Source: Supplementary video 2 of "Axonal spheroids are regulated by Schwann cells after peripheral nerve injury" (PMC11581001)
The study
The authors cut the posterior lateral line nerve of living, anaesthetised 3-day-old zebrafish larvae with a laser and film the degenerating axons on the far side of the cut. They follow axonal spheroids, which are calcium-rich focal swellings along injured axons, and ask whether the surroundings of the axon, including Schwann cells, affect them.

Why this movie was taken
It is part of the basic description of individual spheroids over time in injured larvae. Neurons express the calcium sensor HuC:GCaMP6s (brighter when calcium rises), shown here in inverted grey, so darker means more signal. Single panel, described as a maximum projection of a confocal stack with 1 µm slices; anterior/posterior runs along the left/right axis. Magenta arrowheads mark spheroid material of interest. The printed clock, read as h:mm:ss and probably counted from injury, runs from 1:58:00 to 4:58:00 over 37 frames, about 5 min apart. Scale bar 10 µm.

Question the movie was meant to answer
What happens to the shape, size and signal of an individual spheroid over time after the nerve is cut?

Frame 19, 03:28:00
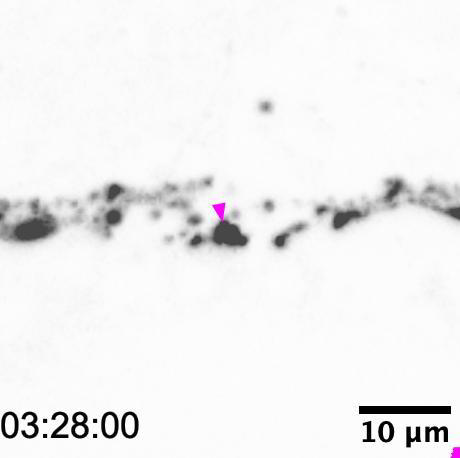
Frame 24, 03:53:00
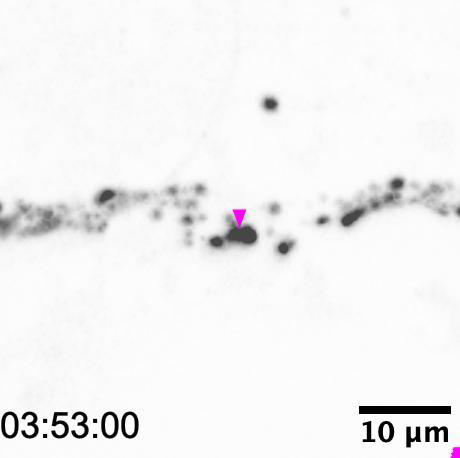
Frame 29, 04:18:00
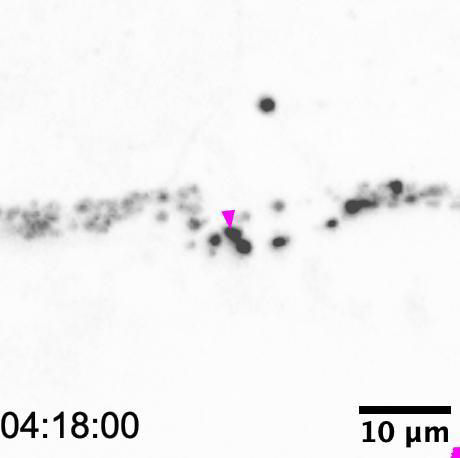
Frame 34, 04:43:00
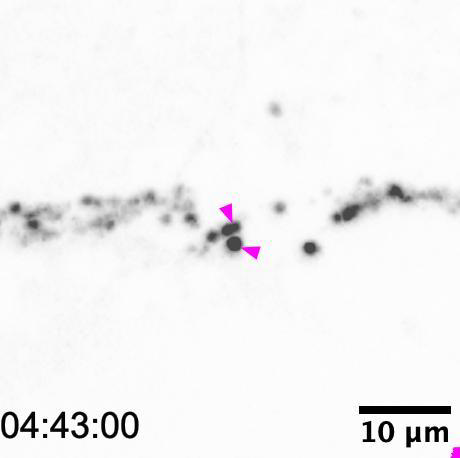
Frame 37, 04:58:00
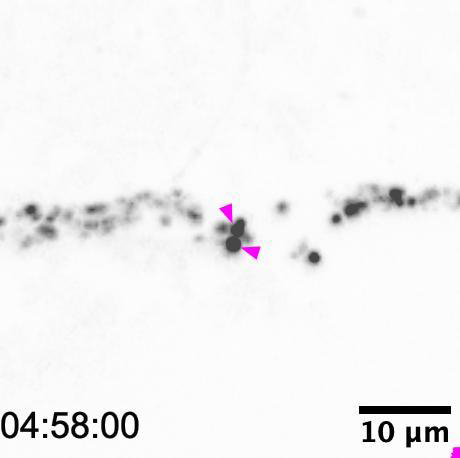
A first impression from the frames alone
A sharply bounded clearing opens in the nerve debris, and remodelling of the marked spheroid, bulb and off-nerve sphere clusters around it. Frames: between 3:13 and 3:18 the fine granules along the nerve edge opposite the marked spheroid disappear over roughly 5 µm. The cut-off then stays nearly fixed to 4:58. The clearing comes to span roughly 10 µm. Debris on its far side arches, and the marked bodies and the streak-derived bulb shift away from the debris line. The off-nerve sphere appears at 3:28 level with this same stretch. Known: Schwann cells and macrophages take up axon debris and are unlabelled here. Inference: the clearing may be the negative image of one cell that has entered the nerve, removes debris locally and pushes or pulls the surviving spheroids. The notes treat these events separately; their shared place and timing suggests a common cause. Local debris dispersal with chance alignment is the alternative.

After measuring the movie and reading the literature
Gap in nerve debris opens in steps
After a fish nerve is cut, one strip of its debris empties in steps over more than an hour as the axons break up, and in the one other movie with a similar gap no labelled Schwann-cell body sits inside it, so nothing seen requires a single debris-eating cell, though unlabelled cells were never tested.

What cannot be tested comes first. No file shows z-slices, transmitted light or labelled macrophages, so what fills the clearing is unknown, and the event is one stretch in one larva.

When a nerve is cut, the detached axons swell into beads, break, and their debris slowly goes. The first reader saw a clearing open at 3:13-3:18 and inferred one unlabelled cell that ate debris and moved the spheroids.

The clearing is real in the upper strip of the nerve: signal falls to near zero while the debris on its right persists. Over the full depth of the nerve there is no sustained gap. Its history differs from the claim. Of seven adjacent bins that empty, three empty before 3:13, the earliest at 2:33, and four from 3:18 to 4:33. The left edge also creeps, though sagging debris may add to this. The marked spheroid remodels from 2:43-3:03. Some timing does favour the reader: three bins, the snapping of the last streak and the off-nerve sphere fall at 3:18-3:33, and the two flanks move about 1 um in opposite directions.

The ordinary account is stepwise axon break-up with local debris loss (about 65%, inferred). The paper times total nerve perforation at 197 +/- 7.5 min, and the last streak here breaks at 198-203 min, but single fish vary widely, so the match is weak. Supplementary Fig. 1 shows a similar break and emptied stretch with a calcium-independent label. None of this explains why one flank keeps its debris.

Among three independent testable movies, one (movie 4) has a comparable gap. It opens at 2:23-2:33 as the last strand breaks, lasts to the end, and contains thin or weak Schwann signal but no bright Schwann-cell body. A macrophage there would be unseen. Movies 6 and 7 have no comparable lasting gap. By the shared full-depth measure the longest runs are 5.0 um (main), 3.4 um (movie 6) and 7.2 um (movie 7, Schwann-ablated), so the main movie does not stand out.

The idea that gaps favour stretches between Schwann-cell bodies rests on one nerve, reaches p below 0.05 in 3 of 12 sampled, dependent frames, and movies 6 and 7 speak against it. I give it 12%.

Debris clearance in this nerve by leukocytes and uptake by Schwann cells are known. What remains is a description of a lasting strip-level gap, with cause untested. A single arriving phagocyte is possible (about 12%) but not supported.

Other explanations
A) One phagocyte arrives at about 3:13, clears debris and moves spheroids (the reader's claim): about 12%. For: step and sphere within 15 min, opposite up/down motion of the two flanks, leukocytes are known to speed debris clearance in this nerve. Against: 3 of 7 bins and the spheroid remodelling come first; no cell outline at low-range contrast, though an unlabelled cell might leave none. Several phagocytes or resident Schwann cells taking up debris over an hour are not excluded and are compatible with the main account.
B) A resident unlabelled body already splaying the axons: about 13%. For: a low-signal lens between the strands in f1 and in movie 3. Against: the clearing lies mainly to its right and in the upper strand. Untested without a label.
C) Depth, focus, bleaching or display: about 5%. The movie is a maximum projection of 22-29 um, flanks stay sharp. Z-slices not available; display is contrast-adjusted and bright bodies are saturated.
D) The off-nerve sphere is on a fine skin neurite: about even odds. For: a similar sphere with a fine tail at x 400, f7-12. Its f19-33 shift (+12 px, or +4 from f20) lies between skin (+10) and debris (+3, -1), so undecided.

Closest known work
PMC11581001 (source, opened): same break-up and timing; it does not discuss how long or where a debris gap lasts in the parts I read. Nearest other paper, PMC3780720 (opened, passages): same nerve, fragmentation from about 3 h and clearance from about 5 h, sometimes saltatory; leukocytes speed clearance, Schwann-cell loss does not change its timing but lowers fragment number. PMC4457030 (opened, passages): Schwann cells phagocytose distal debris live; its 20-50 um gap is a glial gap at the cut. PMC7957880 (review, opened, passages): motor nerves fragment at 151-210 min and perineurial glia also take up debris. Rosenberg 2012 is cited there; not opened. Left as new: only the description of a roughly 10-17 um strip-level gap that lasts over an hour, in 1 main movie plus 1 comparable movie.

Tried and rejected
A check gap metric for movies 6 and 7 used a wrong scale; discarded and redone in a check. A check upper-strip metric is jumpy (4.3, 3.4, 14.3, 6.0, 8.0, 12.9, 6.4 um, one of them at another place, near x 8 um), so it finds the gap only unevenly, and it was not run on movie 4. The script failed to read the movie 4 scale bar; its gap of 80-138 px is about 8-14 um using about 9.9 px/um estimated from the displayed bar. A check widths have a built-in 6.5 um floor. High-gain view saturated to white. Drift did not settle the sphere's layer. No cell outline found in the clearing, but there is no positive control for seeing an unlabelled cell, so this is not evidence of absence. Search for Schwann actin spheres found no matching paper.

